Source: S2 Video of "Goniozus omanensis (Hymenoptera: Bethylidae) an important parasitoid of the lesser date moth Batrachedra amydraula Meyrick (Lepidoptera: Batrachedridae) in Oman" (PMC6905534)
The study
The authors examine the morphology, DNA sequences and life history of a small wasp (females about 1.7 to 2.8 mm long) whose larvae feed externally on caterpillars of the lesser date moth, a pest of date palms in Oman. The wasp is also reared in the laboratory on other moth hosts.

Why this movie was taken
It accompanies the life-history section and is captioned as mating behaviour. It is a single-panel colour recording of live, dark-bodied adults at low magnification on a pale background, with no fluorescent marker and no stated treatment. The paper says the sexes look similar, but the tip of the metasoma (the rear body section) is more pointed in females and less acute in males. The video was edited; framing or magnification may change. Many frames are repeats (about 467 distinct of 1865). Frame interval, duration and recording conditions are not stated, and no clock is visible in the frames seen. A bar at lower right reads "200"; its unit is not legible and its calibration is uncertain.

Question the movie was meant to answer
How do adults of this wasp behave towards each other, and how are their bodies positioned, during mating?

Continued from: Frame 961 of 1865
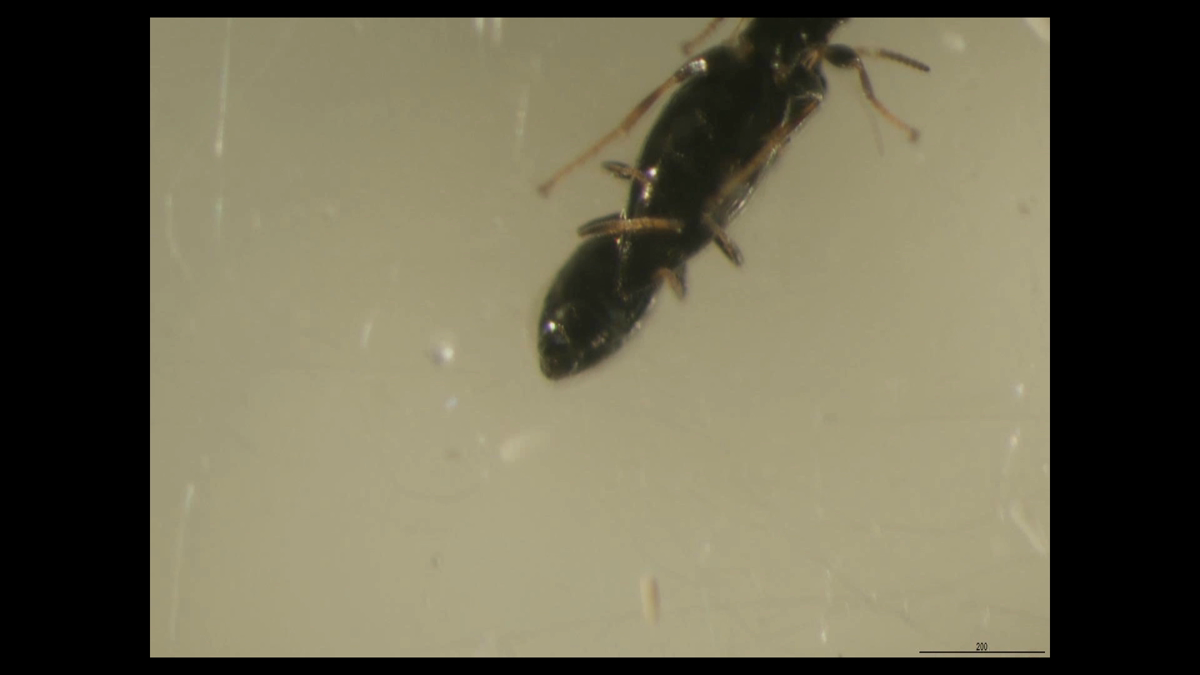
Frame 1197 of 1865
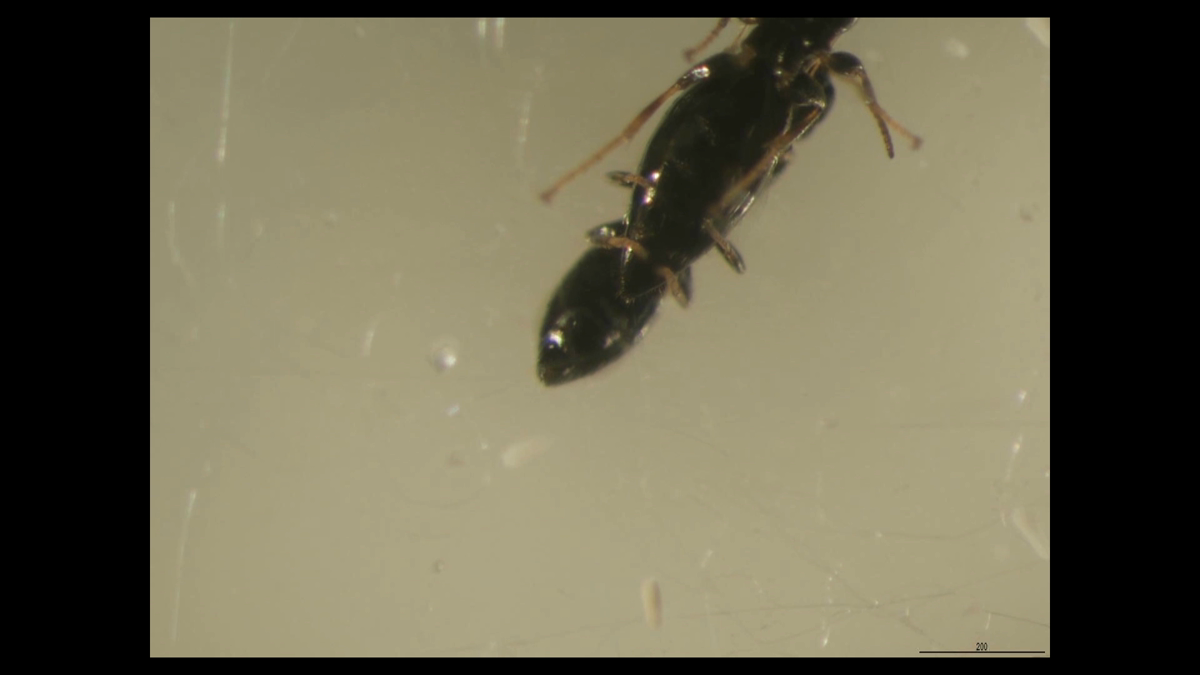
The second wasp stays uncurled but seems to be readying its clasp and genital end, so the pause between attempts continues with the pair still joined by the legs. The rear tarsus that lay flat across the partner's metasoma first bends at its end, then swings back to hook over the tapering tip. It eases partly across again and stays there, opposite its fellow, so the two brace the tip from both sides.

Late in the interval, a broad, dark knob pushes out of the blunt metasomal end, parts into two points, then is drawn back. It is probably the male genital capsule with its paired claspers, everted again and withdrawn by muscles of the last segments; a sting would be a single needle, so this strengthens the case for a male clasper. It emerges free of the partner, so it isn't coupling.

The antenna sweeps down alongside the partner's planted leg, lies along it, then moves past it toward the partner's body, consistent with continued sensing. The partner remains still.

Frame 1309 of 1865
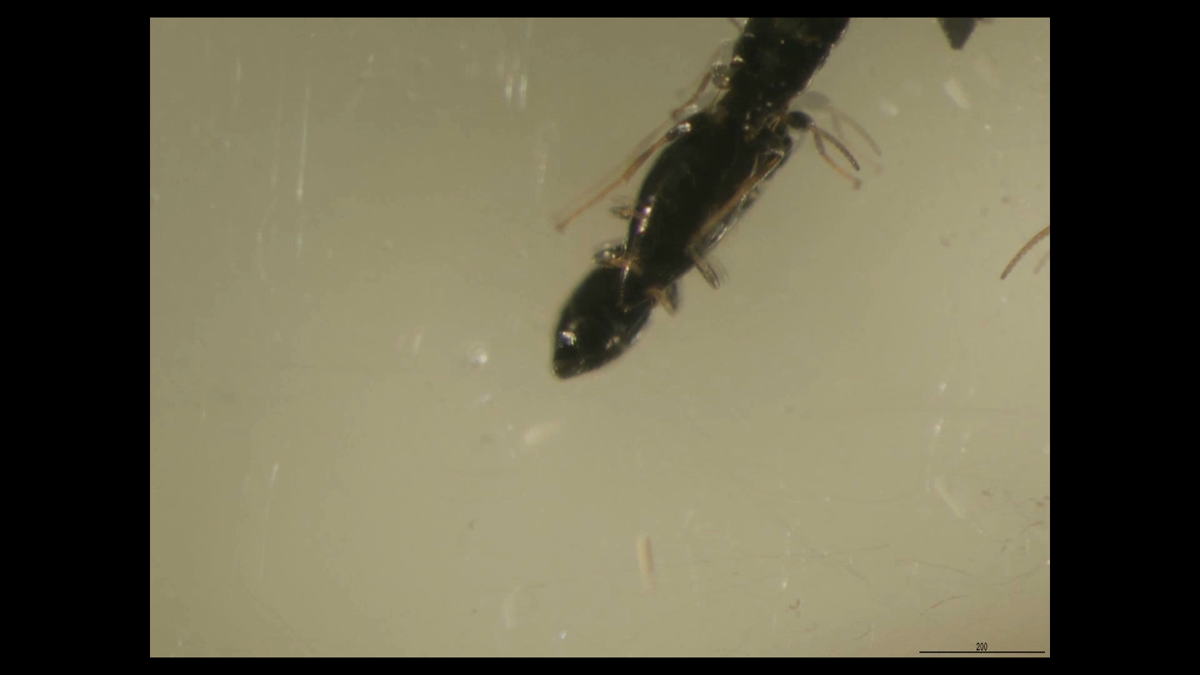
The second wasp stays mounted with its metasoma extended, so the uncoupled pause continues. Both rear tarsi remain hooked over the partner's tapering tip, and the next legs still hold farther forward, keeping the two bodies in line with little movement. The blunt end bulges very slightly, then draws back in. Small telescoping of the last segments or a partial exposure of the genital capsule would explain this, but it is much weaker than the earlier eversion, and no new curl follows.

The antenna beside the partner's waist swings outward across the partner's planted leg and stays there, consistent with intermittent sensing. The partner keeps its stance.

The widening view also shows a beaded antenna and a separate dark body part beyond the pair, so at least one other wasp is probably nearby. It may have been there all along, so I can't call this an approach, and neither the pair nor the newcomer in view visibly reacts. Whether it is a rival male or another female is unknown.

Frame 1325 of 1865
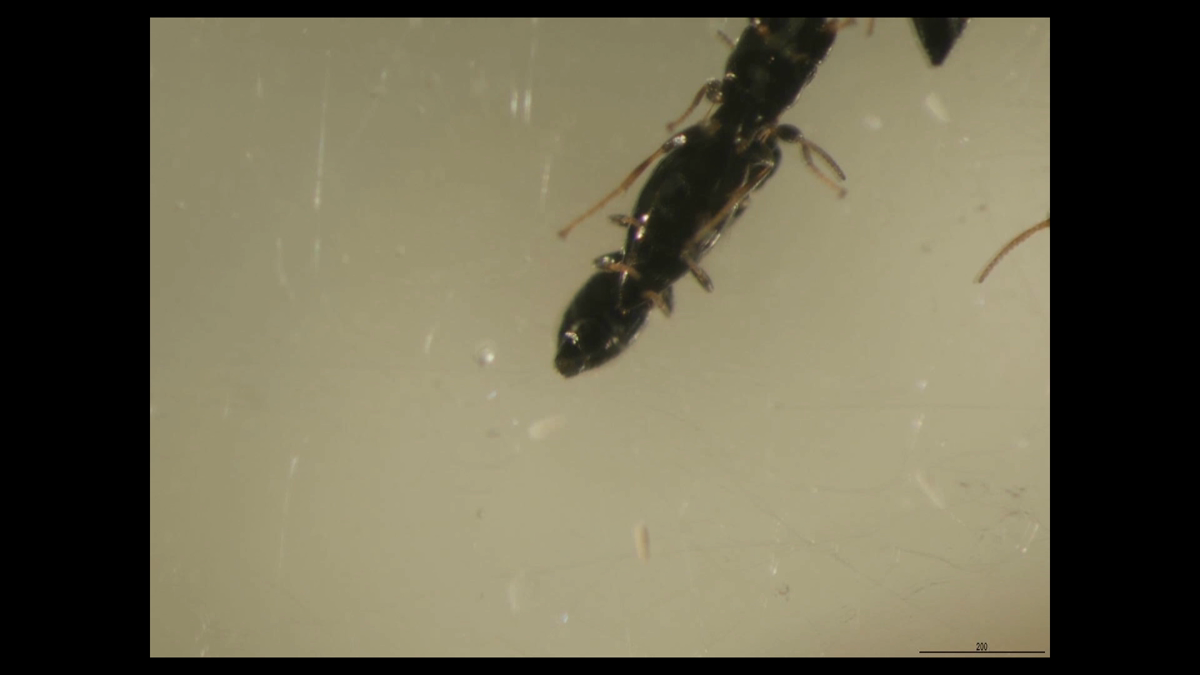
The second wasp stays clasped with its metasoma extended, but its genital end is now slowly pushing out, so the pause isn't wholly inactive. A small, brownish knob becomes gradually more distinct at the blunt tip and is still exposed at the end of the interval. Abdominal pressure and muscles of the last segments are probably easing the male genital capsule partway out, as in the earlier, larger eversion; simple telescoping of those segments could look similar. The tip lies free behind the partner and no curl follows, so this isn't coupling, though it may be preparation for another attempt.

The rest of the clasp is unchanged: the legs stay hooked around the partner's tapering tip, the antenna holds its outward position, and the partner's feet remain planted.

The neighbouring dark body part tapers to a sharp point, probably a metasomal tip and possibly a female's. It and the separate antenna come further into view only because the view widens, so I see no approach.

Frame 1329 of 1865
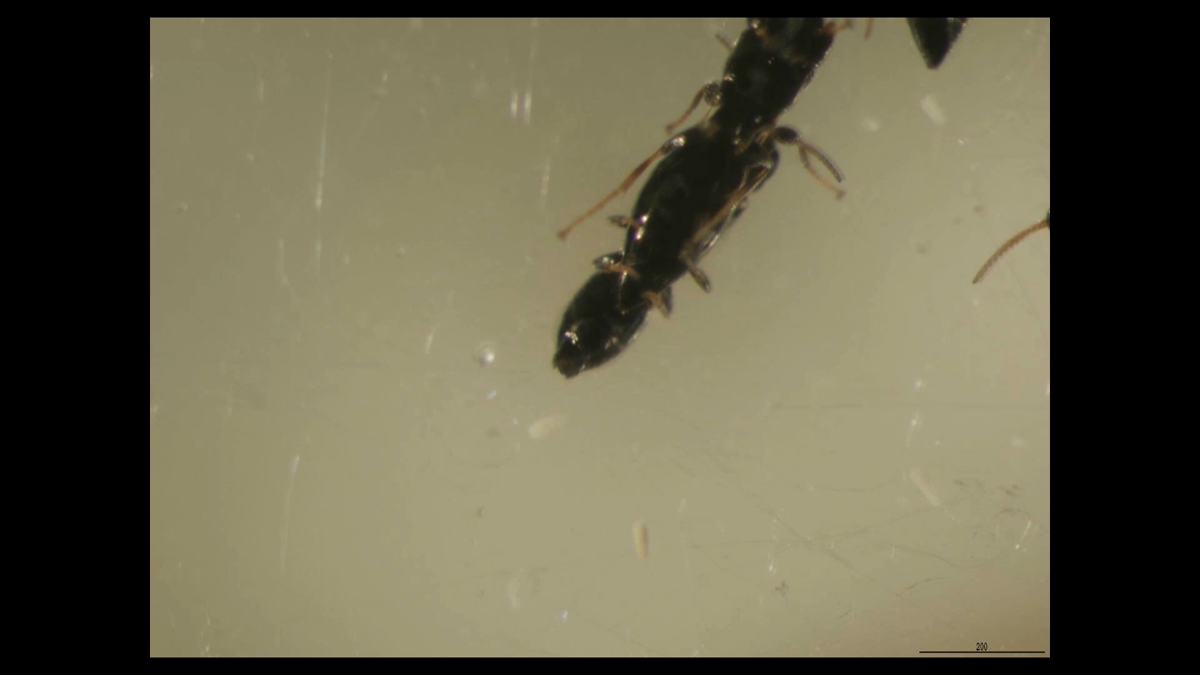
The second wasp keeps its genital end partly exposed while its clasp holds, so it remains uncoupled and possibly preparing for another attempt. The brownish knob at the blunt metasomal tip stands out slightly farther, with a more angular rim on its outer side. That continues the slow protrusion from before and makes a passing bulge less likely. Pressure in the metasoma is probably still easing the male capsule outward. The uneven rim could be the edge of a paramere, one of the paired claspers of the male genitalia, though the change is small and exposed end segments could look similar.

Nothing else in the pair changes clearly: the legs stay hooked around the partner's tapering tip, the antenna holds its outward position, and the partner's feet stay planted. The neighbouring metasomal tip and antenna shift only slightly inward, mostly because the view is still widening, so I see no clear approach.

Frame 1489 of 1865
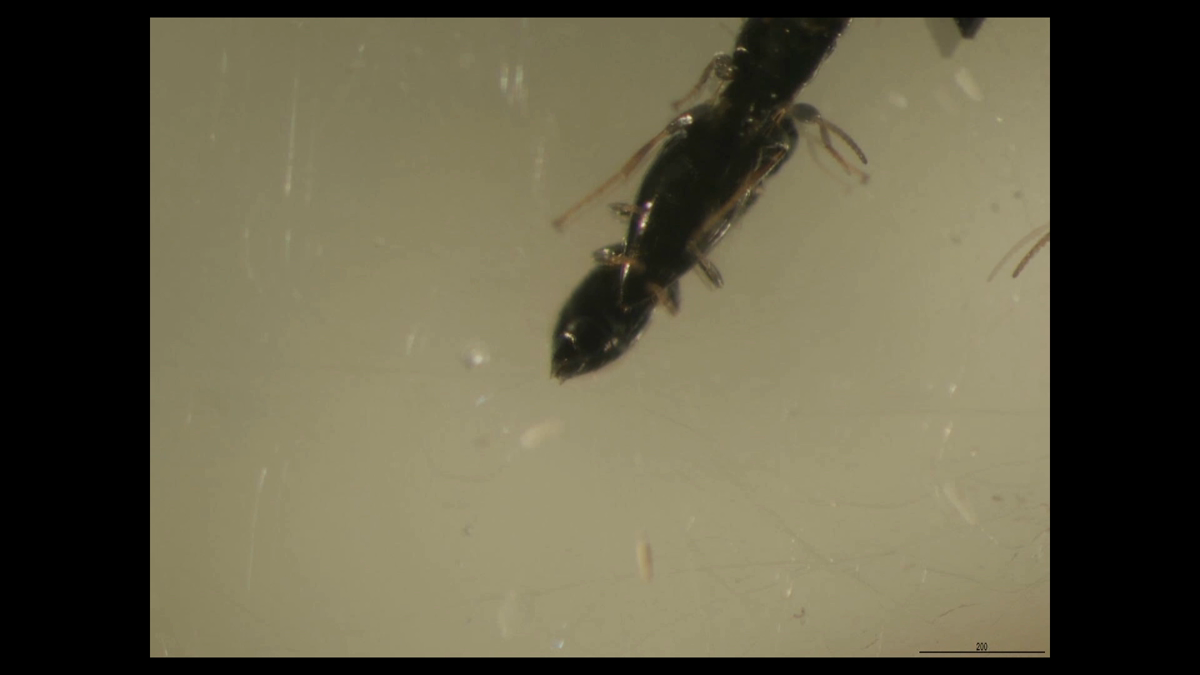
The second wasp stays mounted and uncoupled while its genital end opens, draws in, pushes out again and opens a second time. The brownish knob first stays out and parts into two points, then sinks, leaving the metasomal tip smoothly rounded. Later it gradually re-emerges, and by the end the tip again shows two small points with a gap between them. Muscles of the last segments are probably protracting and retracting the genital capsule, with abdominal pressure helping to push it out. The points could be parted parameres, which would fit a male, but the edges of the end segments could look similar, and this last view is blended with a change in magnification. Exposure is therefore intermittent, as if the capsule were being repeatedly everted and rested.

The tip stays free behind the partner and no curl follows, so sperm transfer is not occurring here. The rear tarsi remain hooked around the partner's tapering tip, and the partner's feet stay planted. The antenna beside its waist shifts only slightly. The neighbouring wasp parts slide outward only because the view narrows, so I see no retreat.

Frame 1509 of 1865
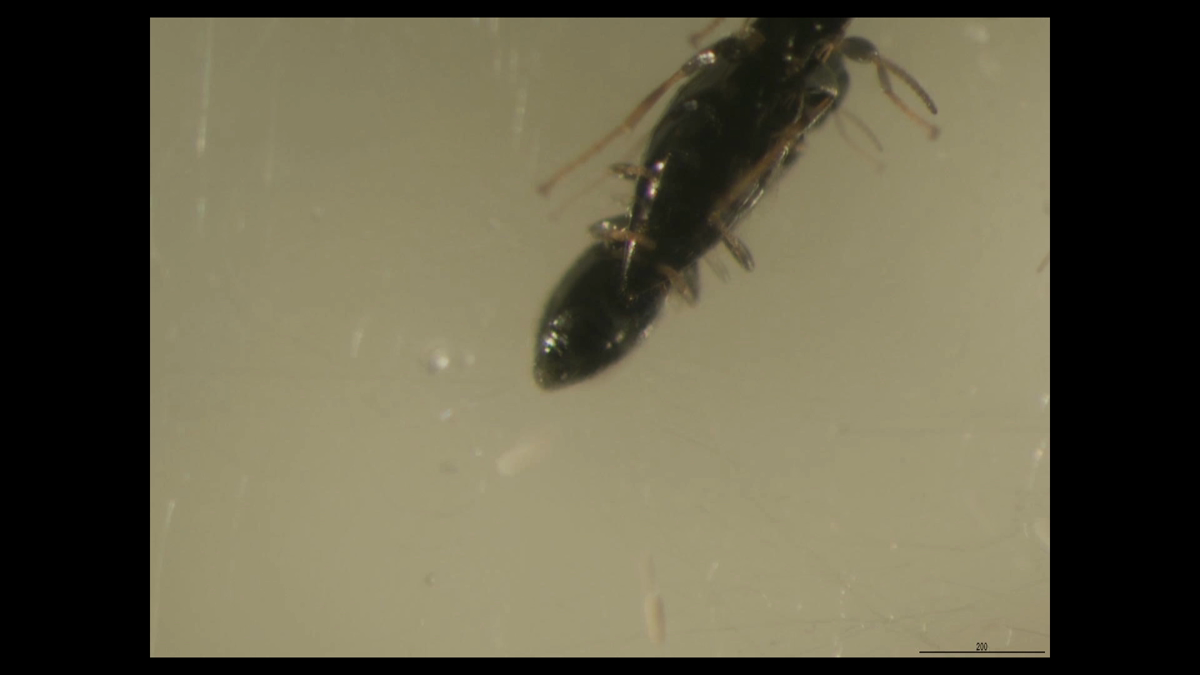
The second wasp closes and withdraws its exposed genital end while staying mounted, so another brief eversion ends without coupling. The two small points and the gap between them persist at first in a clear view, so they weren't just a blending effect as I allowed. They then draw in fairly quickly, and the metasomal tip stays smooth and rounded. Retractor muscles in the last segments are probably pulling the genital capsule back inside as abdominal pressure falls, which would fit parted male parameres closing. End segments telescoping shut could look much the same.

The metasoma keeps its extended length behind the partner's tapering tip once the rising magnification is allowed for, so this isn't the start of a new curl. The rear tarsi remain hooked over that tip, the antenna keeps its outward position, and the partner's feet stay planted. The clasp therefore doesn't depend on the genital end being everted: the legs alone seem to keep the pair together between attempts.

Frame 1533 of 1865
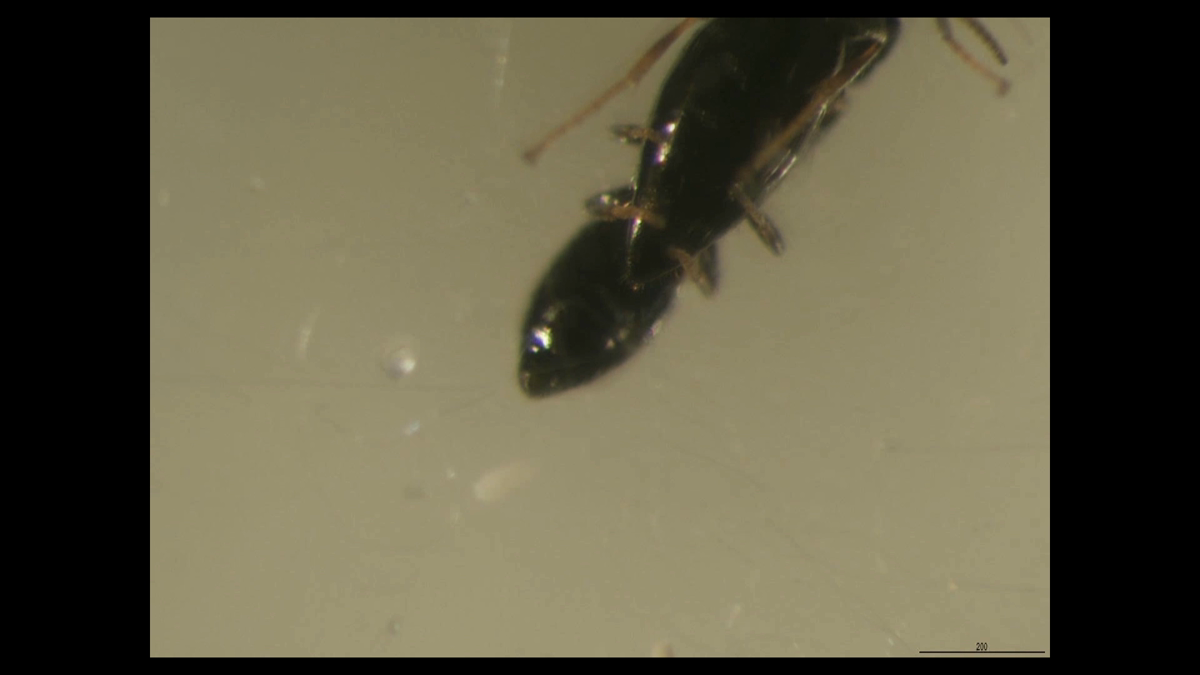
The second wasp stays mounted but uncoupled, with its genital end apparently withdrawn, so the pair has returned to a quiet hold. Allowing for the rising magnification, its metasoma reaches about as far behind the partner's tapering tip as before, with no new curl and no repeat of the two parted points. Faint lines and a slightly squarer rim emerge at its blunt end. These are probably the margins of the last segments coming into clearer view, though a slight opening of those segments can't be excluded.

The rear tarsi stay hooked from either side near the partner's tip, the next legs hold farther forward, and the partner's visible foot remains planted. The antenna shows no independent sweep before most of it leaves the view. Steady tension in the leg muscles probably maintains the clasp while the metasomal muscles rest between attempts. A pause after completed mating would look the same, because sperm transfer cannot be seen.

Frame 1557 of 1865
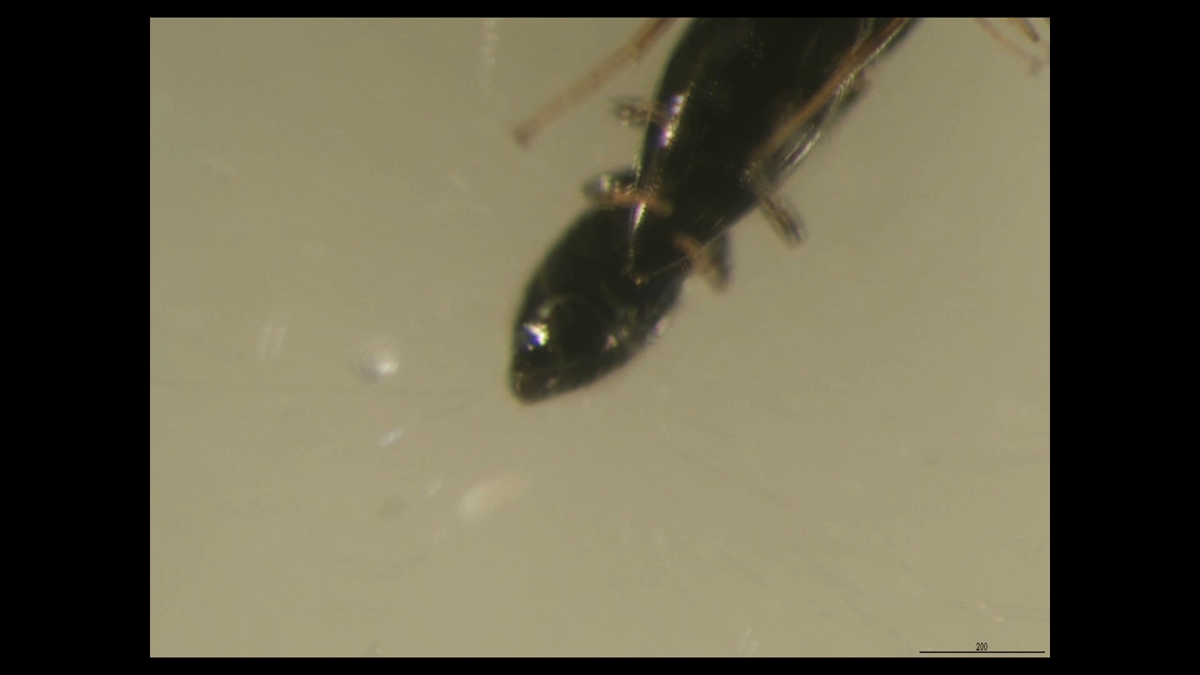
The pair stays in its quiet, uncoupled hold. The second wasp keeps its metasoma extended, and once the rising magnification is allowed for, neither its reach behind the partner's tapering tip nor its leg positions change. The rear tarsi still hook in from both sides near that tip, the next legs hold farther forward, and the partner's visible foot stays planted.

The squared, faintly brownish rim at the blunt end persists without pushing out or parting. That fits exposed margins of the last segments, with the genital capsule probably held inside, better than the start of another eversion, though slight doubling from blended frames hides fine movement. The lack of shifting on either side suggests that the clasp needs only steady leg tension and that the partner is not trying to dislodge its mate. The hold still can't distinguish a rest between attempts from guarding after mating.

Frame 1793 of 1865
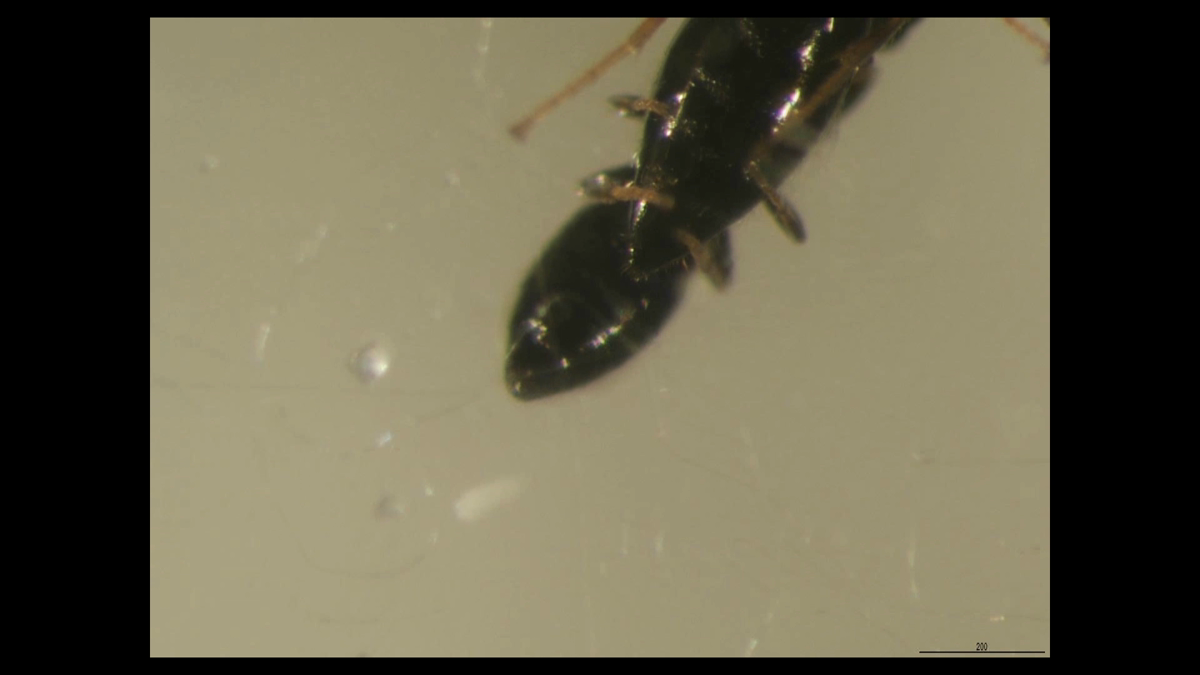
The second wasp stays clasped and uncurled, but its genital end does not stay withdrawn. A brownish rim bulges slightly at the blunt tip once and settles back. Late in the interval the genital end pushes out far more, with two sharp points spreading widely on either side of a brownish centre, then closes and is drawn in before the end. This is the clearest opening so far, and paired points around a central body fit the parameres of a male genital capsule better than the edges of end segments. It emerges free of the partner and no curl follows, so it is not coupling; it could be another preparation, a missed attempt or movement after mating.

The legs take no part in it. The rear tarsi stay hooked around the partner's tapering end, the next legs clasp farther forward, and the partner's visible foot remains planted. Repeated frames mean I can't say how long the opening lasts.

Late highlights brighten on both wasps while the rest of their outlines stay put, so changed lighting explains them better than rolling. Short bristles show along the partner's oblique rear edge, probably setae on its last segments, though they could fringe a folded wing.

